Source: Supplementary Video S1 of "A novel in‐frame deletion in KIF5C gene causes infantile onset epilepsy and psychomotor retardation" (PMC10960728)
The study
The authors examine a KIF5C variant, p.Ser90del (one serine missing in the ATP-binding domain), carried by a boy with epilepsy and psychomotor retardation. They test it with protein modelling, biochemistry, cultured cells and Drosophila. KIF5C is a motor protein that carries cargo along microtubules.

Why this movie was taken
To follow living COS7 cells transfected with GFP-tagged KIF5C. Three labelled panels, left to right: wild-type, p.Ser90del, and p.Glu237Val, a previously reported patient variant used as a positive control. Green is presumably the GFP-tagged KIF5C; the paper does not say what the red channel marks in this movie. Yellow is where green and red overlap. Laser scanning confocal, 63x objective; the methods state one image every 5 min for 2 h. Each panel has its own small clock, hard to read, and the panels may not be synchronised. A scale bar is printed in the right panel only; magnification may differ between panels.

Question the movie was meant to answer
How do the distribution of KIF5C and the shape and movement of the cells compare among the three forms of the protein?

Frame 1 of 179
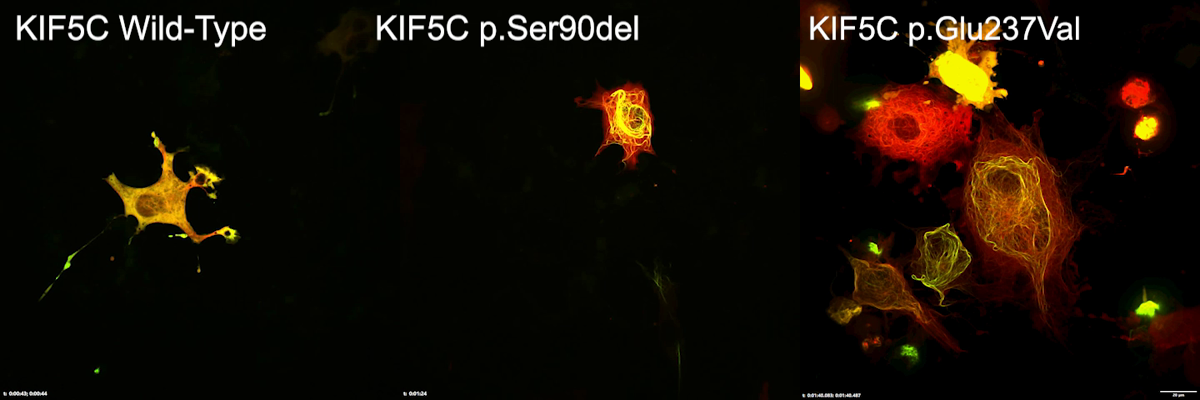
KIF5C is a kinesin-1 motor that normally turns ATP hydrolysis into steps toward microtubule plus ends, which in fibroblast-like cells such as COS7 mostly point outward to the cell edge. When not carrying cargo, kinesin-1 usually folds into an inactive form and stays soluble. Ser90 lies in the ATP-binding loop and Glu237 in the region that couples hydrolysis to release from the track, so the movie asks whether damage at either site changes where the motor resides and how cells move.

The wild-type cell already fits a working motor: KIF5C spreads diffusely through the cytoplasm, is lower in the nucleus, and is enriched relative to the second, unidentified marker at the tips of branched protrusions and in varicosities along a long, thin process. This probably reflects delivery to plus ends.

The brightest p.Ser90del cell instead holds KIF5C on thick, curved filaments coiled around the nucleus, and several p.Glu237Val cells show similar perinuclear filaments. A second, dim, elongated p.Ser90del cell carries KIF5C on a filament tuft at one end and a straight bundle at the other, so the mutant is filament-bound without always being perinuclear. These are probably microtubules bound by motors that cannot let go: a rigor kinesin-1 marks stable microtubules, which lie mostly around the nucleus in COS7, and bundles them at high expression [PMC9998657]. Some rounded p.Glu237Val cells may be unhealthy. One frame cannot show whether the motors are stuck.

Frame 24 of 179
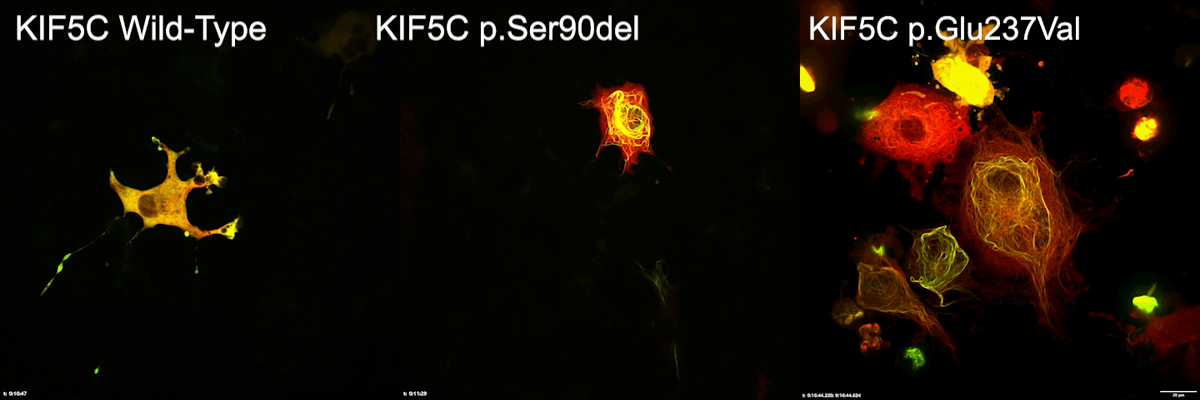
Over roughly 10 to 15 minutes, by the panels' own clocks, the cell edges remodel while the mutant KIF5C stays on its filaments. In the wild-type cell the protrusion tips keep changing shape: one goes from a small ring to a splayed, branched end. KIF5C stays enriched there, and the varicosities along the thin process change shape and spacing. This fits a motor pool that can redistribute, though single motors are not resolved.

In the p.Ser90del cell the thick perinuclear coils keep nearly the same loops while the margin shifts and a side projection shortens. The p.Glu237Val cages are equally persistent. That supports tight binding and perhaps stabilised microtubules, but a persistent pattern could still hide motor exchange.

One p.Glu237Val-panel cell with little KIF5C shows a fine, wavy network in the second marker, so that marker probably labels microtubules or another cytoskeletal filament. Its ruffled edge still moves, and elongated bodies of unknown identity lengthen and bend along its rim.

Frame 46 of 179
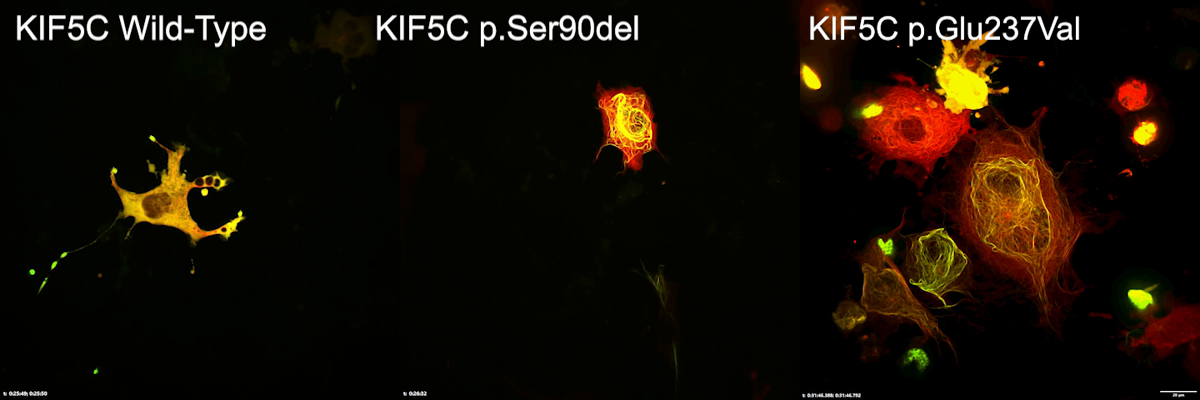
Over about 15 minutes by the panels' clocks, wild-type KIF5C gathers further at the retracting ends of the cell while the mutant cages stay put. One broad wild-type corner narrows into a process with a KIF5C-rich knob, other tips condense into beads, and the varicosities along the long process separate. The beaded side arm meanwhile gains round spaces that exclude KIF5C, from one to three. Continued delivery probably keeps the motor at the ends, though shrinking cytoplasm could also concentrate it.

The p.Ser90del cell pulls in its side projection almost completely while its lower spikes remain, and the filaments that ran into that projection curl into a loop at its base. The filaments therefore outlast the protrusion around them, as stabilised microtubules would. The coils keep their overall pattern.

The p.Glu237Val cages also persist. The triangular p.Glu237Val cell thins its tapered tail, and the margin of the cell with little KIF5C ruffles outward on one side and withdraws on the other. Mutant cells can therefore still remodel their edges, presumably through actin. In the cell with little KIF5C, the elongated rim bodies shorten and round up, as flexible membrane compartments might. A p.Glu237Val cluster in a small neighbouring cell enlarges, perhaps through accumulation, although a focus change could contribute.

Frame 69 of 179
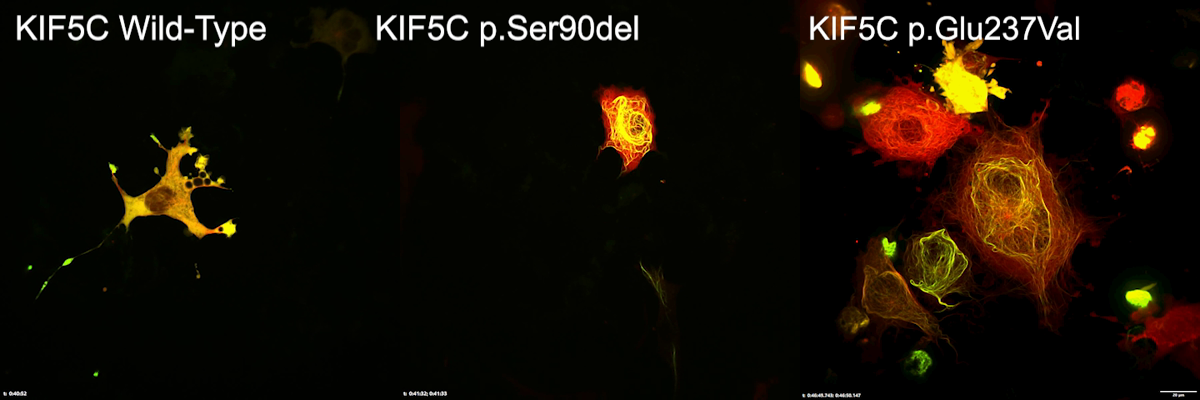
Wild-type KIF5C behaves as a mobile pool that follows the reshaping cytoplasm. Over about 15 minutes by the panels' clocks, two varicosities on the long process meet and merge into one larger swelling, reversing their earlier separation. Bulk cytoplasm probably slides along the process, carrying motor with it, so varicosity movement alone does not demonstrate kinesin stepping.

The wild-type ends are not simply retracting. The broad upper arm spreads a ragged lamella and then divides, while a side branch grows from the neighbouring arm and ends in a KIF5C-rich ruffle. Actin assembly probably drives this spreading, with microtubule transport or trapped cytoplasm keeping the tips enriched. Round spaces that exclude KIF5C shift and change number along that arm; they could be vacuoles, or gaps enclosed by thin cytoplasm.

Mutant filaments outlast the protrusions that held them. The triangular p.Glu237Val cell withdraws much of its tail, leaving thin strands, and the KIF5C-bearing filaments at its base become wavy instead of disappearing. A lower p.Ser90del spike shortens as its filament kinks. The main cages keep their loops, further supporting long-lived filament binding, though motor exchange remains untested.

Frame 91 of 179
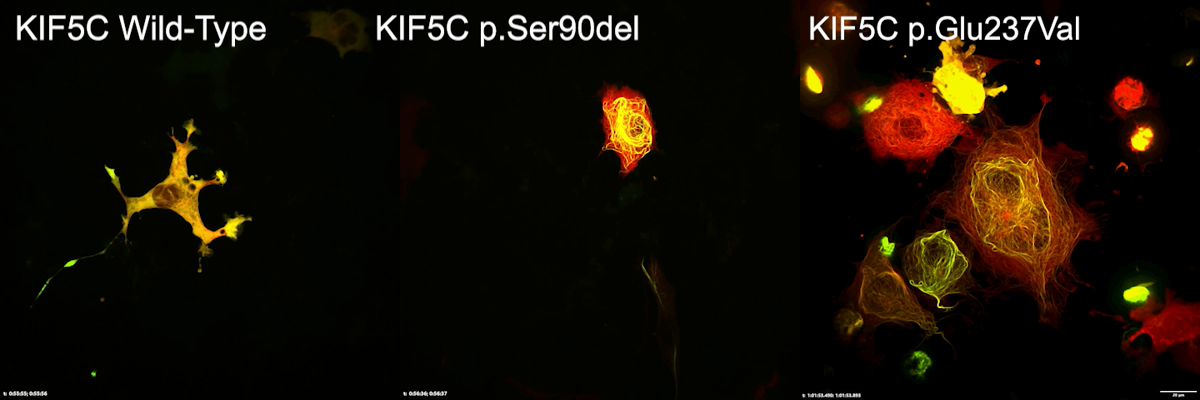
Wild-type KIF5C keeps following whichever edges are active. Over about 15 minutes by the panels' clocks, the lower arm's tip fans into a larger, KIF5C-rich ruffle and a new ruffle grows beside it, while the upper arm's lamella splits into two branches. One branch thins and loses its enriched end; the other keeps a small ruffle. The KIF5C-rich knob on a thread beside that arm is drawn back into it. Enrichment therefore tracks spreading tips, probably because actin opens the edge and motor then arrives along microtubules or with inflowing cytoplasm.

The KIF5C-excluding round spaces fall from about four to two larger ones beside the nucleus, while small ones persist near tips. This favours vacuoles over gaps; they are perhaps macropinosomes taken up at ruffles, moving inward and fusing or shrinking, though fusion is not resolved.

The p.Ser90del coils and p.Glu237Val cages keep their main loops. Around its cage, the largest p.Glu237Val cell spreads a broad lamella poor in KIF5C and lengthens its knobbed thin process slightly, so protrusion does not require releasing the caged motor. In the triangular p.Glu237Val cell, the filaments where the tail withdrew now fold into tight loops, probably because they are too long-lived to disassemble as the edge retracts past them.

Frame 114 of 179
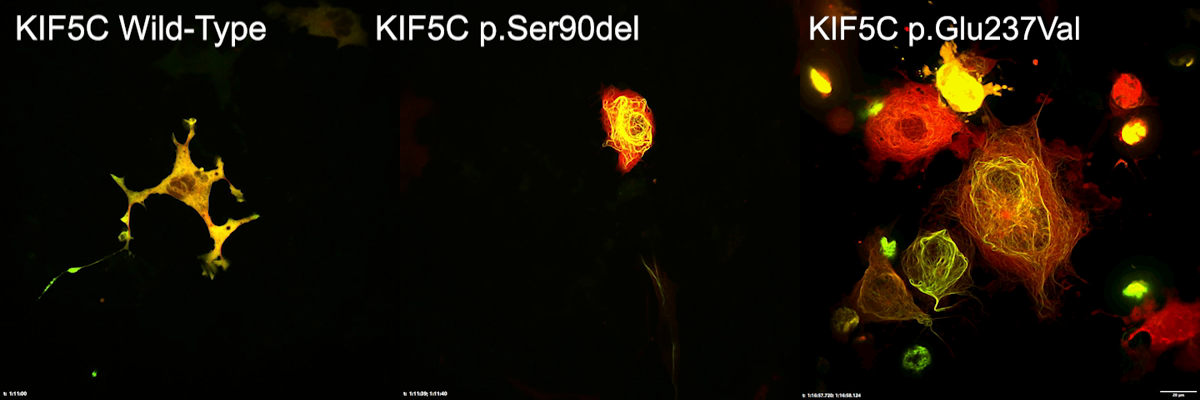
The wild-type cell now moves as a whole, and its protrusive activity switches from branch to branch with KIF5C following. Over about 15 minutes by its clock, the nucleus shifts by roughly 0.6 of its own length away from the long process, whose base is drawn into a thinner trailing bridge. The side arm opens a broad ruffle that then shrinks to a small tip on a thin neck. The lower arm's fan narrows to a tapering process with a KIF5C-rich end, while its beaded neighbouring branch swells into a large ruffle. Small swellings appear near the base of the long process, the lower one curled like a ruffle. Local bursts of actin assembly probably drive these switches, and contraction of the rear probably helps move the body. Motor enrichment can build at a new tip within roughly 5 to 10 minutes, by transport or cytoplasmic inflow.

The two spaces beside the nucleus lose contrast, through shrinkage or a focus shift, so their fate is uncertain.

The p.Ser90del coils and p.Glu237Val cages keep their main loops. The largest p.Glu237Val cell's thin process keeps its reach and straightens while its knob opens into a small ruffle around the tip. Its broad lamella advances further and then begins to break up, so the edge stays active around a persistent cage.

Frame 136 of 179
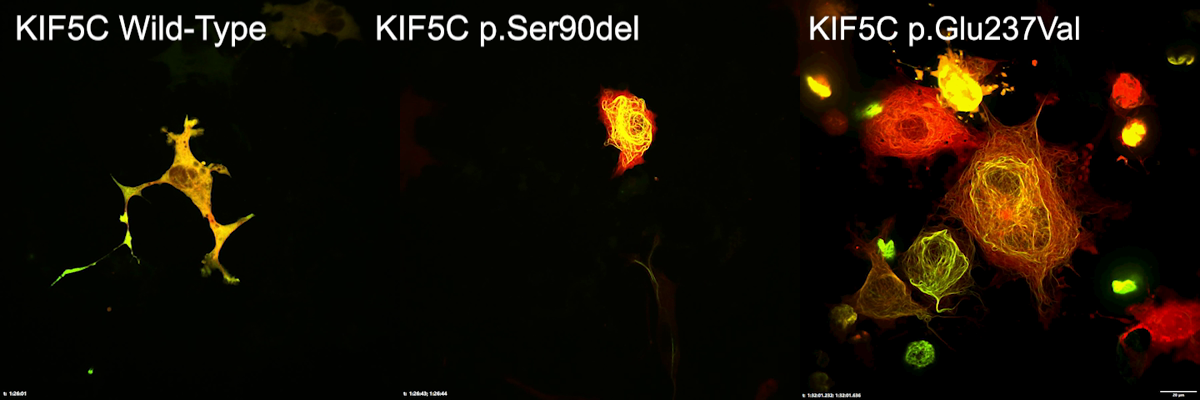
The wild-type cell now draws in its trailing branches while spreading at its upper arm, and KIF5C is redistributed with both. Over about 15 minutes by its clock, the nucleus moves further toward that arm, whose two small tips broaden into one ruffled lamella, which then breaks into lobes. The side arm shrinks to a bead on a thread and is pulled back into a short, curled stub. The curled swelling at the base of the long process gives way to a larger KIF5C-rich wedge as the process's far end pulls inward and its varicosity elongates. Cytoplasm is probably being squeezed toward the cell, so this enrichment need not mean new motor stepping.

Thin necks become relatively richer in the second marker, as expected if it labels microtubules packed where little soluble motor fits. The spaces beside the nucleus are still visible, so their earlier fading was probably partly focus.

The p.Ser90del coils and p.Glu237Val cages keep their main loops. The dim, elongated p.Ser90del cell sends out two diverging processes from one end, each carrying a KIF5C-bearing filament bundle that bends as its process advances, with tips relatively richer in the second marker. Mutant motor can thus sit on filaments inside a growing process without collecting at its tip, and at low expression it need not form a perinuclear cage.

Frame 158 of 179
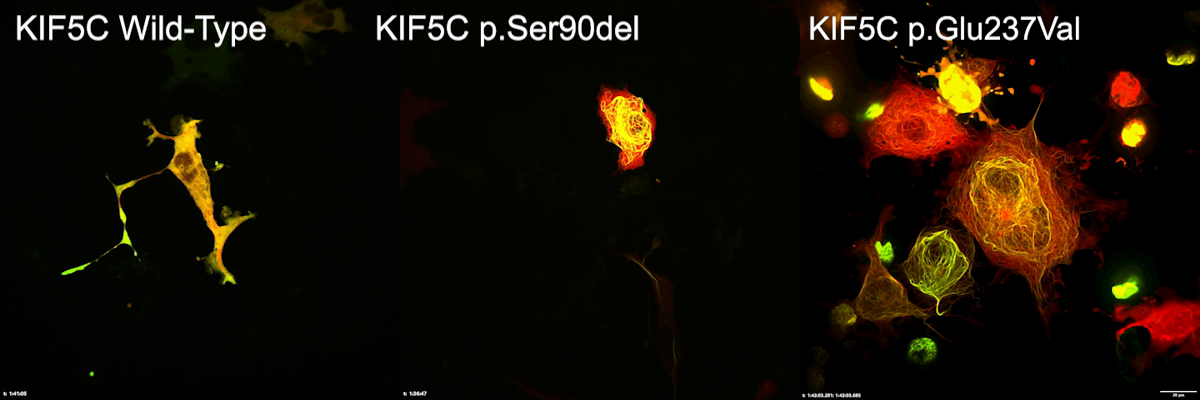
The wild-type cell is narrowing into an elongated shape, and its KIF5C-rich ruffles open at some branches while others empty. Over about 15 minutes by its clock, the upper arm's side lobe ruffles outward, then collapses into a thin forked branch with a neck rich in the second marker. A faint, rounded dome then appears beside it, perhaps a bleb or thin lamella. New ruffles spread along the lower arm's side branch, and a lower fan shrinks and regrows. The curled stub near the nucleus becomes a small KIF5C-rich body on a very thin stalk, whose neck is first relatively rich in the second marker and then barely detectable. The link to the long process also thins while its far end keeps pulling inward, probably under contractile tension as the nucleus continues toward the upper arm.

The p.Ser90del coils and p.Glu237Val cages keep their main loops. The small triangular p.Glu237Val cell lengthens a tapered process dominated by the second marker, so extension again proceeds without KIF5C enrichment at the tip. The dim p.Ser90del cell keeps its two filament-filled processes.

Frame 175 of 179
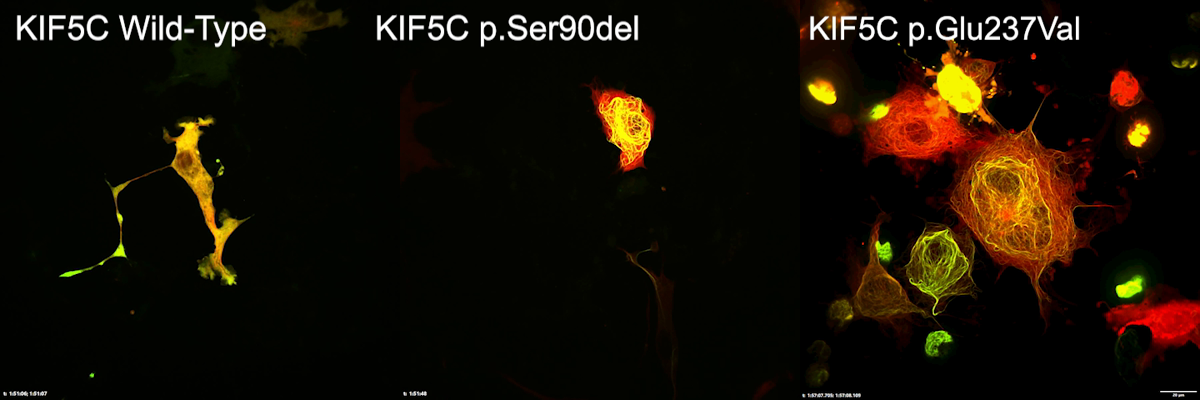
The wild-type cell keeps shifting its KIF5C with its active edges, while p.Ser90del and p.Glu237Val cells reach outward around lasting cages. Over about 10 minutes by its clock, the wild-type upper arm withdraws its forked branch and spreads a lobed, T-shaped lamella. The lower side branch tapers as the fan beside it enlarges into a KIF5C-rich ruffle. The small KIF5C-rich side body becomes beaded but still hangs from the cell by a fine thread, so it has not visibly pinched off.

The p.Ser90del cell pushes out a new pointed protrusion at its upper corner, near where its side projection was lost, and fine filaments fan into it. This protrusion is dominated by the second marker, with the KIF5C coils left behind.

Over about 15 minutes, a curved filament bundle at the side of the largest p.Glu237Val cell straightens and lengthens as the edge draws in around it, ending in a thin fan dominated by the second marker. KIF5C appears along the bundle but is not enriched at its end, so some mutant motor occupies peripheral filaments too. The second marker's bright focus, with filaments radiating from it, looks like a centrosome, strengthening its reading as a microtubule label.

The coils and cages keep their main loops, consistent with very slow release, though motor turnover was never measured.

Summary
Kinesin-1 turns ATP hydrolysis into steps along microtubules, so it must bind and release its track. Wild-type KIF5C behaves as a mobile pool. It fills the cytoplasm and enriches at protrusion tips and swellings, building at new ruffles within about 5 to 10 minutes. Between 0:26 and 0:56 on its clock, the cell withdraws some arms and two varicosities merge. By 1:26 the long process is pulling inward, and by 1:51 the cell body is elongated and the nucleus has travelled about two of its own lengths, fastest from 0:56 to 1:11. Actin assembly and contraction probably drive these changes, while transport and cytoplasmic flow both could move the motor.

From the start to about 1:52, p.Ser90del KIF5C stays on thick perinuclear coils as the cell loses its side projections and finally extends a new one. p.Glu237Val forms similarly lasting cages to about 1:57, while several cells extend or withdraw processes. The cages persist but deform slowly, and their KIF5C signal brightens by roughly 30 to 90 percent, through expression, compaction or focus. Both mutants probably release microtubules poorly, a rigor-like state, though neither binding nor turnover was measured.

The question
The movie answers the question partly. The distribution contrast is clear from frame 1 and persists through frames 46, 91, 136 and 175: wild-type KIF5C is diffuse and tip-enriched, whereas both variants sit on filaments, perinuclear in the brighter cells. p.Ser90del therefore resembles the known patient variant. The study's cargo movie agrees: after motor is coupled to peroxisomes, the wild-type cell's peroxisomes collect at its tips within about 25 minutes, while those in both mutants stay among the motor-coated filaments.

Shape and movement are less certain. The wild-type cell is branched, remodels strongly and moves its nucleus, whereas the main p.Ser90del cell and the largest p.Glu237Val cell barely shift. Yet mutant cells do extend processes (frames 136 and 175), so filament-bound motor does not abolish protrusion. With one prominent cell each for wild-type and p.Ser90del, differing expression levels, possibly different magnifications and some rounded cells, motility cannot be compared reliably.

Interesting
1. In the largest p.Glu237Val cell, the cage differs from the finer network around a centrosome-like focus (frames 91 to 175). Mutant motor may prefer, or create, a stable microtubule subset; a known rigor kinesin-1 selects stable microtubules at low expression and bundles them at high expression [PMC9998657]. Confidence is moderate for the separation and low for its cause. Staining for tubulin, acetylated tubulin and pericentrin, followed by nocodazole washout and FRAP, would test subset, stability and motor exchange.

2. Mutant-decorated filaments outlast the protrusions around them. As the p.Ser90del side projection withdraws they curl into a loop (frames 24 to 46), and as the triangular p.Glu237Val cell's tail retracts they fold into tight coils (frames 46 to 114). Retraction may buckle microtubules too stable to disassemble, which could be one way the coils form. Confidence is high for folding and low for mechanism. Blebbistatin or dynein inhibition, and comparison with wild-type cells expressing a tubulin marker alone, could separate these.

3. A dim p.Ser90del cell keeps KIF5C on filaments at its two ends and, by frame 136, inside two growing processes. The perinuclear cage may therefore depend on expression level or cell shape. Confidence is high for the pattern and low for the cause, with one such cell. Scoring motor position against expression, with acetylated tubulin staining, would test it.

